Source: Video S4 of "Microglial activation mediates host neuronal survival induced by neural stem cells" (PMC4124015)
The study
The authors culture 250 µm brain slices from adult ICR mice on a membrane, with or without mouse embryonic neural stem cells in the compartment below, and examine neuronal viability and the behaviour of the slices' own microglia.

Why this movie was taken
It is one of three example movies (Videos S3 to S5) illustrating the categories used to score microglia, based on displacement of the cell body and on extension or withdrawal of branches. Microglia in live slices were labelled with fluorescent Alexa Fluor-IB4 isolectin. Confocal stacks of about 10 sections, spanning up to 100 µm in depth, were taken every 5 min for 4 h at 35°C with a 20× objective. This is an Imaris 3D rendering in a single panel with a bounding box, not raw fluorescence. The paper does not explain the white, red, blue/purple or other colours, and it is unclear whether this cell came from a co-cultured or a control slice. Scale bar 30 µm. The printed clock starts at zero but is corrupted by the last frame, so it cannot be used for timing.

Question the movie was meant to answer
Does this microglial cell change position or shape during the recording, and how far does it travel?

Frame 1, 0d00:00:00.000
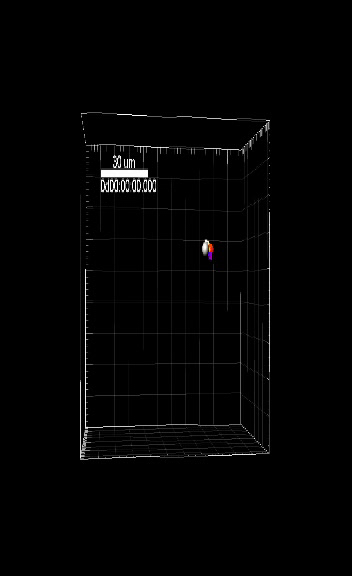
A single microglial cell, the brain's resident macrophage, is being followed inside a living slice of adult mouse brain. In slices from young adult mice such somata usually stay almost still while their actin-driven branches sample the surroundings (PMC13365027). Cutting changes this: in other acute slices, ATP released by damage acts on P2Y12 receptors to redirect branches, cells round up within one to two hours, and somata move toward the cut face in a way that depends more on the fractalkine receptor CX3CR1 than on P2Y12 (PMC11208608). Neural stem cells below the membrane could alter this behaviour through soluble factors, but whether this slice had them is unknown. The lectin IB4 binds galactose-containing glycans on the microglial surface, so it locates the cell without reporting its activation state.

Here the lectin signal is not shown. The smooth sphere, about 4 µm across once the picture's vertical stretch is allowed for, marks the soma's tracked position, and the small pieces against one side are probably segments of its time-coded track, as in the companion movie of a migrating cell. Neither shows true size, branches or rounding. Neighbours and any attractant source are hidden too. One frame cannot show motion; this position is the baseline for soma displacement.

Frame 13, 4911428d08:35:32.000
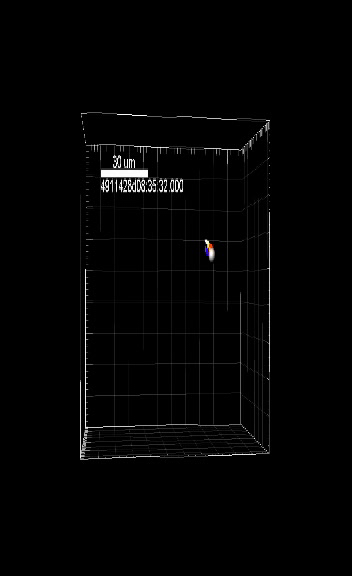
The microglial soma has made a short local shift rather than a migration. It held its position through most of the interval, then appeared about one body-marker width away, some 4 to 5 µm in projection; movement in depth could add to this. Without a usable clock, this single step gives no speed.

A shift this small could come from actomyosin-driven repositioning of the soma, perhaps as a branch anchors and pulls. Slice movement would look the same because no neighbouring cells are shown, and it is a real possibility: in the companion raw movies of this study the whole field of microglia drifts together by roughly 10 to 15 µm over two to three hours. Nothing here identifies an attractant.

The adjoining segments stay in place while the soma marker moves off some and over others, as expected of a track drawn in full from the start rather than of protrusions carried by the cell. The marker keeps its size and smooth outline, so branch extension or withdrawal cannot be judged.

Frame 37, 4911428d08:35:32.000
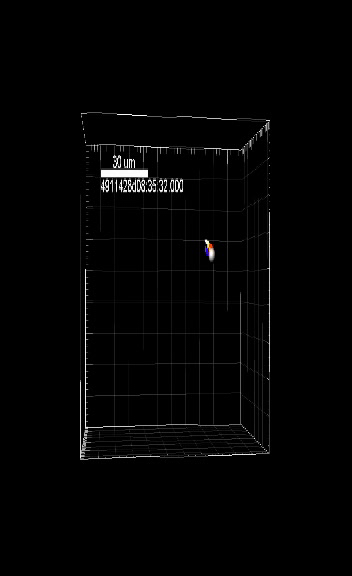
The microglial cell shows no further displacement: its soma marker keeps the same place, size and outline, and the adjoining segments do not change. Because the corrupted clock is also identical throughout, this may be one held time point rather than a cell at rest, so it cannot show that the soma has settled.

The segments are the cell's track, and the part visible here spans only about 6 to 7 µm in projection, with any travel in depth hidden. The segments lie bunched and partly side by side, which would suit a soma jittering or doubling back locally better than one crawling steadily toward a source. That confinement probably reflects a cell still anchored in its territory by its branches and the dense neuropil, although slice drift could contribute to the small shifts. Branch extension or withdrawal, the other half of the scoring, remains unanswerable here because no processes are rendered.

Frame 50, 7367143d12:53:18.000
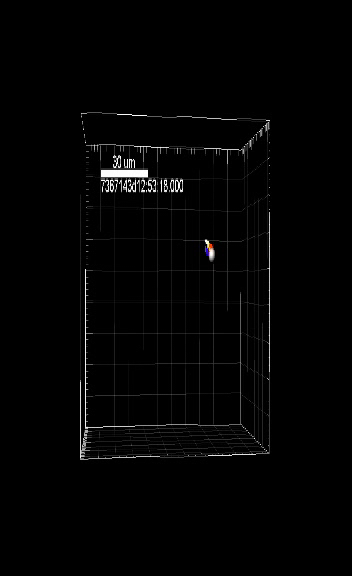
The microglial soma stays where it was, and this time the stillness carries some weight. The printed clock, though meaningless as a duration, switches to a new value, so this is probably a new time point rather than the same one held. Across that switch neither the soma marker nor the track beside it changes measurably, so any movement in projection is below about 0.3 µm. Everything after the switch is identical, so it adds no further evidence of rest.

One quiet step after a 4 to 5 µm shift fits a cell that repositions in short bouts within its territory better than one crawling steadily up a chemical gradient. Whether its branches stayed active meanwhile is unknown; in other preparations, microglial processes keep extending and retracting around a stationary soma (PMC13365027).

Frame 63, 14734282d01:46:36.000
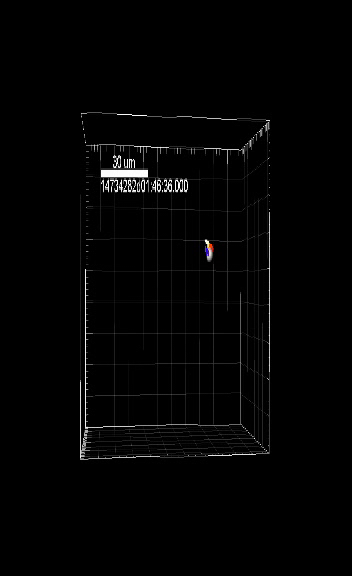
The microglial soma is making small adjustments around one spot rather than travelling. It first steps about 1 µm away from the bunched track segments, holds while the clock is unchanged, then comes back toward them by slightly less, moving sideways in the same sense both times. It ends about 1.3 µm to the side of where this interval began and about 3.5 µm from its position at the start of the movie, in projection. An early piece of track now lies across the soma's front, so it has probably also moved away from the viewer in depth.

Reversal along one axis argues against steady chemotaxis and supports local jitter. Branches pulling unevenly on an anchored soma through actomyosin could probably produce this, but tissue drift or error in placing the marker could too at this scale.

The clock values are nearly whole multiples of one step (two, three, four, now six), suggesting successive time points. In companion movies from this study with intact clocks, time points are 9 to 10 min apart rather than 5. On that spacing this interval spans about half an hour, nearly an hour into the recording. Branch behaviour remains hidden.

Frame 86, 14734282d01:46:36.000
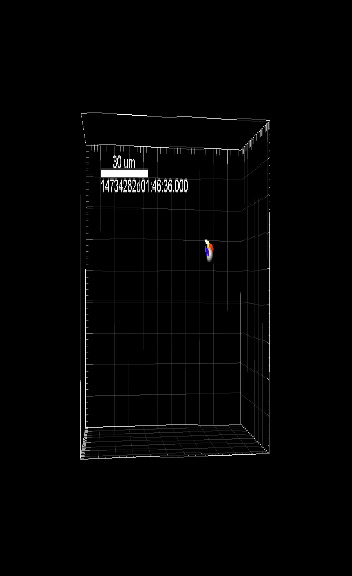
The microglial cell shows no new behaviour here: its soma marker and the bunched track segments keep the same position and outline throughout. The clock value never advances, so this is most likely one time point held on screen. It therefore cannot show that the soma has come to rest, and it neither strengthens nor weakens the case for local jitter.

The net result is unchanged, with the soma about 3.5 µm from its starting point in projection. If each clock step is one 9 to 10 min time point, about an hour of the cell's life has been sampled so far. Whether its branches are surveying the tissue meanwhile remains hidden.

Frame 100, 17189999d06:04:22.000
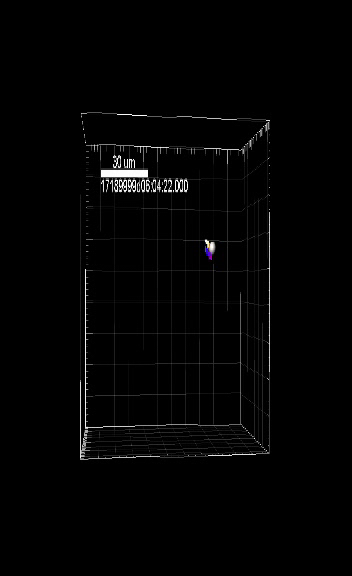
The microglial soma makes another short lurch, moving about 2.6 µm in projection at the clock's change, then stays put while the value is held. The clock is now at seven times its basic step, so if that step is one 9 to 10 min time point, the soma moved at roughly 0.3 µm/min. A brief actomyosin contraction against anchored branches could probably do this, though tissue drift remains possible.

The soma leaves one end of the segment bunch, uncovering a piece there, and comes to lie over a piece that was already drawn before it arrived. The track therefore shows path still to come as well as path already taken. Its compact bunch suggests the soma stays local throughout, in projection. The early track piece that had crossed the soma's front no longer does so. Branches remain unseen.

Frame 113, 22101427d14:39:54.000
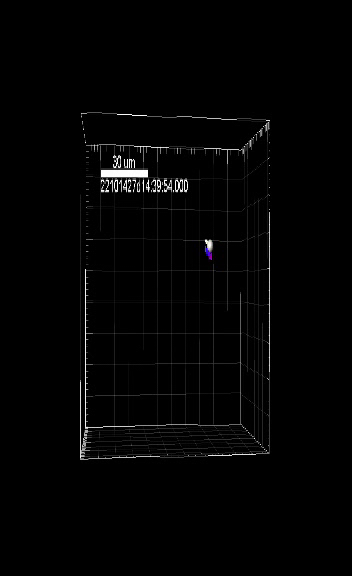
The microglial soma turns and then pauses, so it is still repositioning locally rather than migrating. At the first of two clock changes it moves about 1.4 µm in projection, undoing most of the sideways part of its last lurch while continuing along the track away from the end it left, and covers a piece it had just exposed. At the second it shifts by about 0.2 µm, within the error of placing the marker. Because the clock advances there, that stillness probably reflects a new time point.

If each clock step is one 9 to 10 min time point, the soma slowed from roughly 0.15 µm/min to almost nothing. A lurch, a turn and a pause would fit an anchored soma under uneven actomyosin pull from its branches, but at this scale drift or a shift in the tracked centre could look the same. Nothing suggests persistent movement up an attractant gradient. The track bunch has not lengthened, and with no branches rendered, their extension or withdrawal remains unknown.

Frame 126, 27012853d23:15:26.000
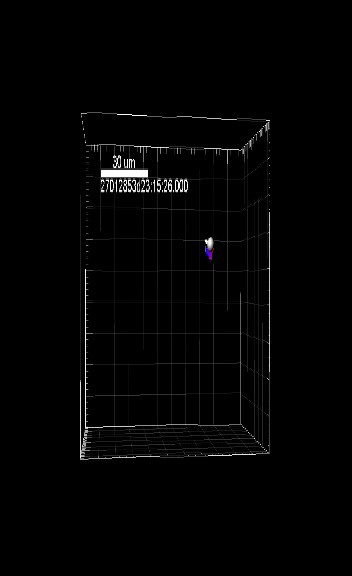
The microglial soma is still drifting within its small territory, now more slowly. It holds place while the clock is unchanged, then sits roughly 0.7 µm farther along in projection, continuing away from the end of the track it occupied before its last lurch. The clock advances by two basic steps, so if each is one 9 to 10 min time point, the mean speed is only about 0.04 µm/min, though a larger move and return between the two could be hidden. Slow readjustment of an anchored soma would fit, but drift or centring error is equally possible at this size.

A small track piece now shows on the soma's flank. It was already visible there early in the movie, so the soma had hidden it and has now uncovered it, and the track remains a fixed record of the whole path. Roughly 100 to 110 min may have been sampled. Branches remain unseen.

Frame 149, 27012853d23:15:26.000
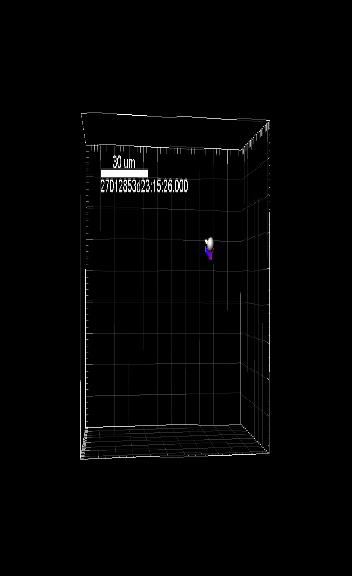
The microglial soma shows no new movement: its marker and the bunched track pieces keep the same place and outline throughout. Because the clock stays at eleven basic steps, this is most likely one time point held on screen, so it cannot show that the slow drift seen just before has ended, nor does it add to the case for an anchored soma.

The small track piece on the soma's flank also persists without change, as expected of a fixed record of the path. The working picture is still a soma making short, partly reversed moves within a few micrometres in projection, with depth travel and branch activity unseen.

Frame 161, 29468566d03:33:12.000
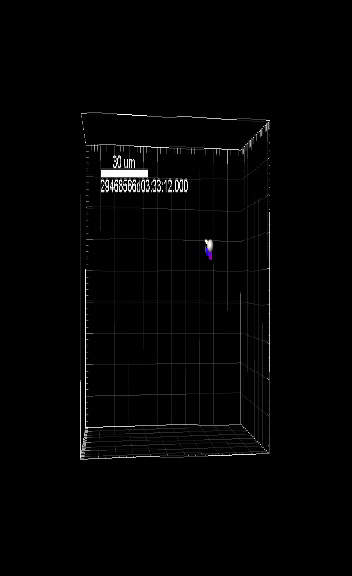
The microglial soma makes another small adjustment within the same patch of tissue and then shows nothing further. As the clock advances by one basic step, to twelve, the soma marker shifts about 0.7 µm in projection toward the main bunch of track segments, covering part of it. If that step is one 9 to 10 min time point, the speed is roughly 0.07 µm/min. The stillness afterwards comes with an unchanged clock, so it does not show rest.

A step this small could be an anchored soma responding to uneven tension in its branches, but slice drift or error in finding the cell's centre would explain it equally well. After nearly two hours on that timing, the soma has not left its small territory in projection.

The small track piece on the soma's flank disappears because the soma moves over it. Branch activity and depth travel remain unknown.

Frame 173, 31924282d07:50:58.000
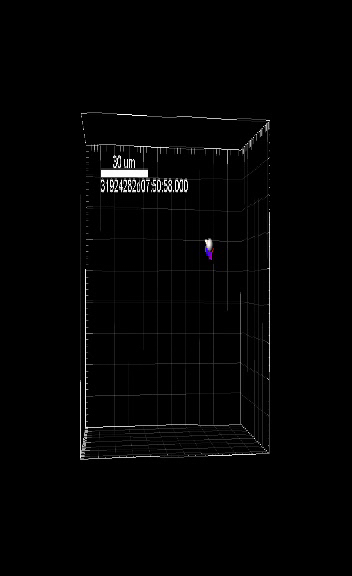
The microglial soma partly undoes its last small step, so it is still jittering about one spot rather than making progress. As the clock moves to thirteen basic steps, the soma marker shifts about 0.4 µm in projection, back away from the main bunch of track segments and slightly sideways, then stays put while the clock is unchanged. If that step is one 9 to 10 min time point, the speed is about 0.05 µm/min, after some two hours sampled in total.

A step out and back of this size would suit a soma held elastically by its branches and the surrounding neuropil, but error in locating the cell's centre would also produce uncorrelated reversals like this, so active force generation is not required.

The small track piece reappears on the soma's flank as the soma moves off it. Depth travel and branch activity remain unseen.

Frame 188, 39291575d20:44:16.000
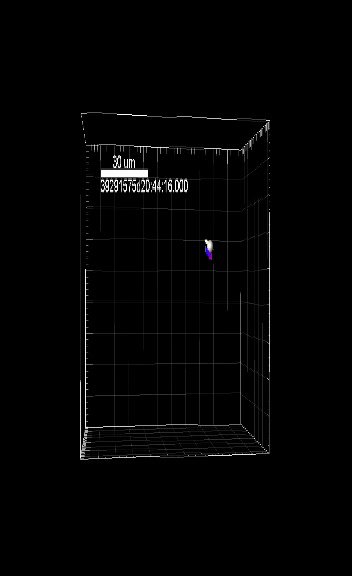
The microglial soma slips back toward the main bunch of track segments and then almost stops, continuing its confined jitter. As the clock reaches fourteen basic steps, the soma marker moves about 0.8 µm in projection, exposing a small track piece at the end it leaves and largely covering the one on its flank. It holds while the clock is unchanged, then shifts by about 0.4 µm, partly backward, by step sixteen.

If each step is one 9 to 10 min time point, the soma slowed from roughly 0.09 to about 0.02 µm/min net, although step fifteen could hide a move and return. After some 145 to 160 min, it is still about 3 µm from its starting point in projection.

Repeated returns over the same ground would suit a soma tethered by its branches and surrounding neuropil, with no sign of sustained chemotaxis. Drift or centring error could still produce steps this small, and branch activity and depth travel remain unseen.

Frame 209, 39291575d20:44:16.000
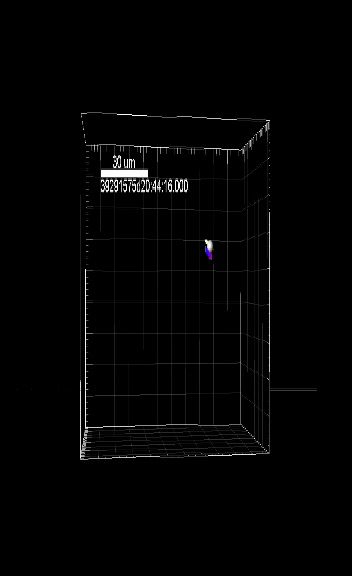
The microglial soma shows no new movement: its marker and the bunched track segments keep the same position and outline throughout. Because the clock stays at sixteen basic steps, this is most likely one time point held on screen, so it cannot show that the near-stop seen just before has lasted, and it adds nothing for or against a tethered soma.

The thin line that appears beyond the imaged volume is a display artefact and not a process sent out by the cell, so branch extension or withdrawal is still unseen. On a spacing of 9 to 10 min per step, about two and a half hours have been sampled, with the soma confined to a few micrometres in projection and any travel in depth unresolved.

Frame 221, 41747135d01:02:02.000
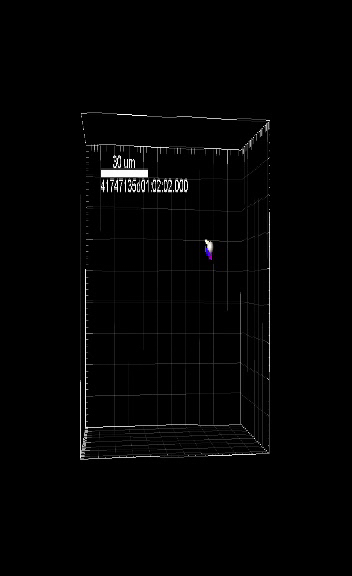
The microglial soma makes only a tiny adjustment, so its near-stop probably continues. As the clock reaches seventeen basic steps, the soma marker moves about 0.3 µm in projection, toward the main bunch of track segments, exposing slightly more track at the end it leaves and covering the last sliver of the piece on its flank. It then stays put while the clock is unchanged, which does not show rest.

If that step is one 9 to 10 min time point, the speed is about 0.03 µm/min after some 155 to 170 min sampled. This would suit a soma sitting in its neuropil with little net pull from its branches for the moment, but a displacement this small is also within reach of centring error or slice drift, so it need not be active movement. Travel in depth and branch activity remain unseen.

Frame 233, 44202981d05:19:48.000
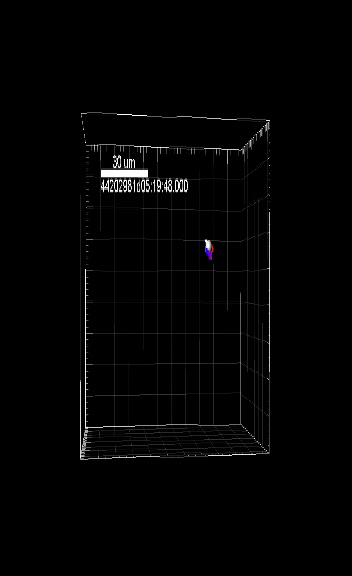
The microglial soma moves again after its brief near-stop, partly reversing its recent slide, so it is still jittering locally rather than settling. As the clock reaches eighteen basic steps, the soma marker shifts about 1.2 µm in projection, mostly sideways and partly back toward the track end it had been leaving. It uncovers the small track piece on its flank, then holds while the clock is unchanged, which does not show rest.

If the step is one 9 to 10 min time point, the speed is roughly 0.12 to 0.13 µm/min, nearly three hours into the recording. A short pause followed by a return would fit a tethered soma pulled unevenly by its branches, though slice drift or centring error could do the same. The flank piece reappears where it was before, because the soma had only been hiding it. Depth travel and branch activity remain unseen.

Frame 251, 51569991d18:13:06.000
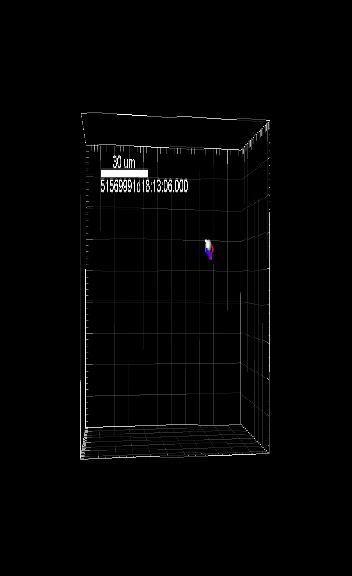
The microglial soma is nearly stationary again. The clock passes through nineteen to twenty-one basic steps, yet the soma marker shifts by no more than about 0.3 µm at either change and ends almost exactly where it was at step eighteen. Because the clock advances, this stillness spans new time points, although step twenty could hide a move and return.

If each step is one 9 to 10 min time point, the soma has made almost no net progress over about half an hour, after some 190 to 210 min sampled. The soma has now alternated between short shifts and quiet spells without extending its path, which fits a cell whose branches and surrounding neuropil hold it in place, with any pull on it probably close to balanced for now. Equally, a shift this small needs no cellular force, since centring error or slice drift could produce it. Travel in depth and branch activity remain unseen.

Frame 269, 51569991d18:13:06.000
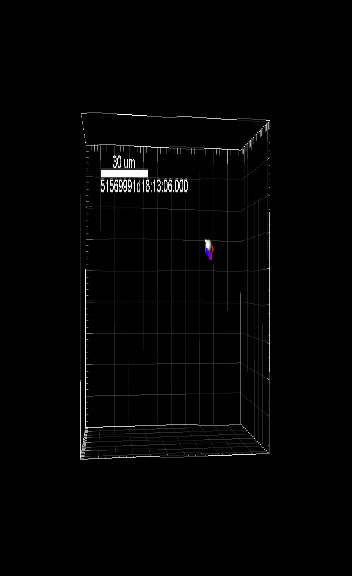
The microglial soma shows no new movement: its marker and the track segments beside it keep the same position and outline throughout. Because the clock stays at twenty-one basic steps, this is most likely one time point held on screen, so it does not extend the quiet spell seen just before or strengthen the case for a tethered soma.

On a spacing of 9 to 10 min per step, the evidence now covers more than three hours of the 4 h recording. Over that time the soma has made short, partly reversed moves within a few micrometres in projection, with no sustained travel that would suggest chemotaxis. Slow migration along the depth axis remains possible, and it matters because in other acute slices microglial somata move toward the cut face (PMC11208608). Because no processes are rendered, the cell could be extending or withdrawing branches without any sign of it here.

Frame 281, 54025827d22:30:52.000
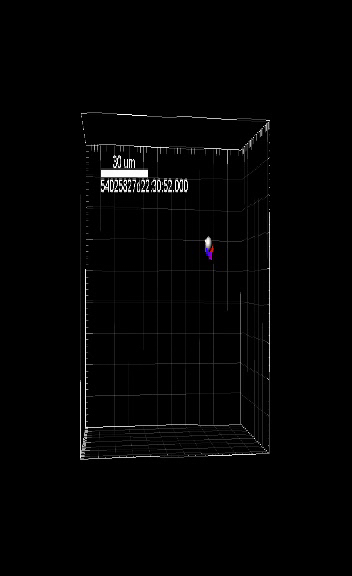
The microglial soma breaks its quiet spell with a short move back over ground it occupied earlier, so it is still shifting within its territory rather than migrating. As the clock reaches twenty-two basic steps, the soma marker moves about 0.7 µm in projection, away from the main bunch of track segments, uncovering more of them and covering the small end piece it had left exposed since step fourteen. It then holds while the clock is unchanged, which does not show rest.

If the step is one 9 to 10 min time point, the speed is roughly 0.08 µm/min, about 200 to 220 min into the recording. The move largely undoes the earlier slide toward the bunch, so it is not good evidence of chemotaxis. A tethered soma pulled by a changing balance of branch tension could probably do this; slice drift or centring error remains possible. Depth travel and branch activity are still unseen.

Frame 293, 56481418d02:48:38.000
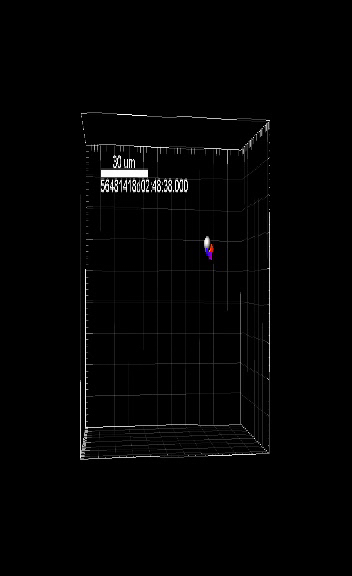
The microglial soma makes one more small adjustment, this time mostly sideways, so it is still wandering within its territory rather than migrating. As the clock reaches twenty-three basic steps, the soma marker shifts about 1 µm in projection, uncovering more of the track segment on one flank and covering a small pale bump on the other. It then holds while the clock is unchanged, which does not show rest.

If the step is one 9 to 10 min time point, the speed is roughly 0.1 µm/min, after some 205 to 230 min sampled. The last step carried the soma away from the main bunch, whereas this one runs across that direction, so the two do not add up to a steady heading up an attractant gradient. A tethered soma could probably swing like this as branch tension shifts, but centring error or slice drift would explain so small a move. Depth travel and branch activity remain unseen.

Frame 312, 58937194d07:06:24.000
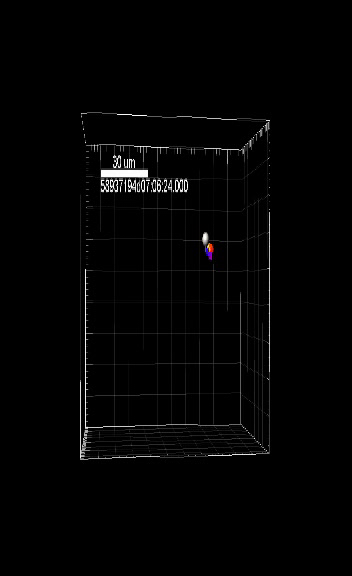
The microglial soma makes its largest move since step seven, pulling away from the main bunch of track segments, and this slightly weakens the case for pure back-and-forth jitter. As the clock reaches twenty-four basic steps, the soma marker shifts about 1.6 µm in projection and exposes more of the track. It then holds while the clock is unchanged, which does not show rest. It ends about 3 µm from where the movie began.

If the step is one 9 to 10 min time point, the speed is roughly 0.17 µm/min, and the 24 steps fill about 215 to 240 min, essentially the whole 4 h recording. The move resumes the outward direction of step twenty-two, so a modest local drift may be building. Uneven branch tension on the soma could probably drive it, but two outward steps do not establish chemotaxis, and slice drift remains possible.

The thin line between soma and bunch has been drawn in the same place ever since the soma left its starting position, so it is part of the track and not a new branch. Branch behaviour and depth travel remain unknown.

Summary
In young adult brain slices, a microglial cell usually holds its soma nearly still while actin-driven branches survey the neuropil (PMC13365027), although cutting damage can draw somata toward the slice surface (PMC11208608). Here the soma, shown only by a smooth tracking marker, wanders within a small territory without clear migration. It jumps about 4.5 µm at the first visible move, makes smaller moves up to a 2.6 µm lurch at step seven, and then mostly shifts by 1 µm or less, with many reversals, until it steps outward by about 1.6 µm at step twenty-four. Branch tension on an anchored soma could probably cause this, but slice drift or centring error remains possible. In the companion raw movies the whole field drifts by roughly 10 to 15 µm over two to three hours, more than this cell's entire range.

The clock is corrupted, but companion movies of the study show time points 9 to 10 min apart. At that spacing the 24 steps last about 3.6 to 4 h, matching the stated recording length. Speeds are then about 0.3 µm/min or less at single steps.

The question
The movie answers this partly. The cell changes position modestly. Comparing the first and last frames, the soma ends about 3 µm from where it began. Its greatest separation between any two displayed time points, from step four to step twenty-four, is about 6 µm. Adding the displayed steps gives a path of roughly 19 µm, part of which is error in placing the marker; five time points are not shown, and movement in depth is hidden. By comparison, the companion immotile cell shifts about 3 µm in under an hour, and the locomotory cell travels roughly 50 µm. This fits local soma displacement rather than sustained migration. Shape is not answered: no frame renders branches, and the marker's constant outline is not cell shape. The movie therefore cannot show whether branches extended or withdrew.

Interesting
First, the soma alternates short shifts with quiet spells, such as steps eighteen to twenty-one. This could reflect intermittent actomyosin pulling, but confidence is low at this step size. Fixed beads or neighbouring somata would correct for drift, and blebbistatin would test myosin's role.

Second, the soma often returns over ground it has already covered, which could mean that branches and neuropil tether it. Confidence is moderate for confinement in projection and low for tethering. Mean squared displacement from the three-dimensional coordinates would test confinement, and laser-cutting a branch while imaging the raw lectin signal would test the tether.

Third, most net displacement between steps twenty-one and twenty-four is outward, and early in the movie the track's overlap with the soma hints at movement in depth. Either could belong to a directed response, but equally to a random excursion or drift. Confidence is low. In acute slices, soma movement toward the cut face was impaired without CX3CR1 but not by P2Y12 blockade, which instead impaired branch redistribution (PMC11208608). Tracking depth in many cells with each pathway blocked, with and without stem cells, would test it.

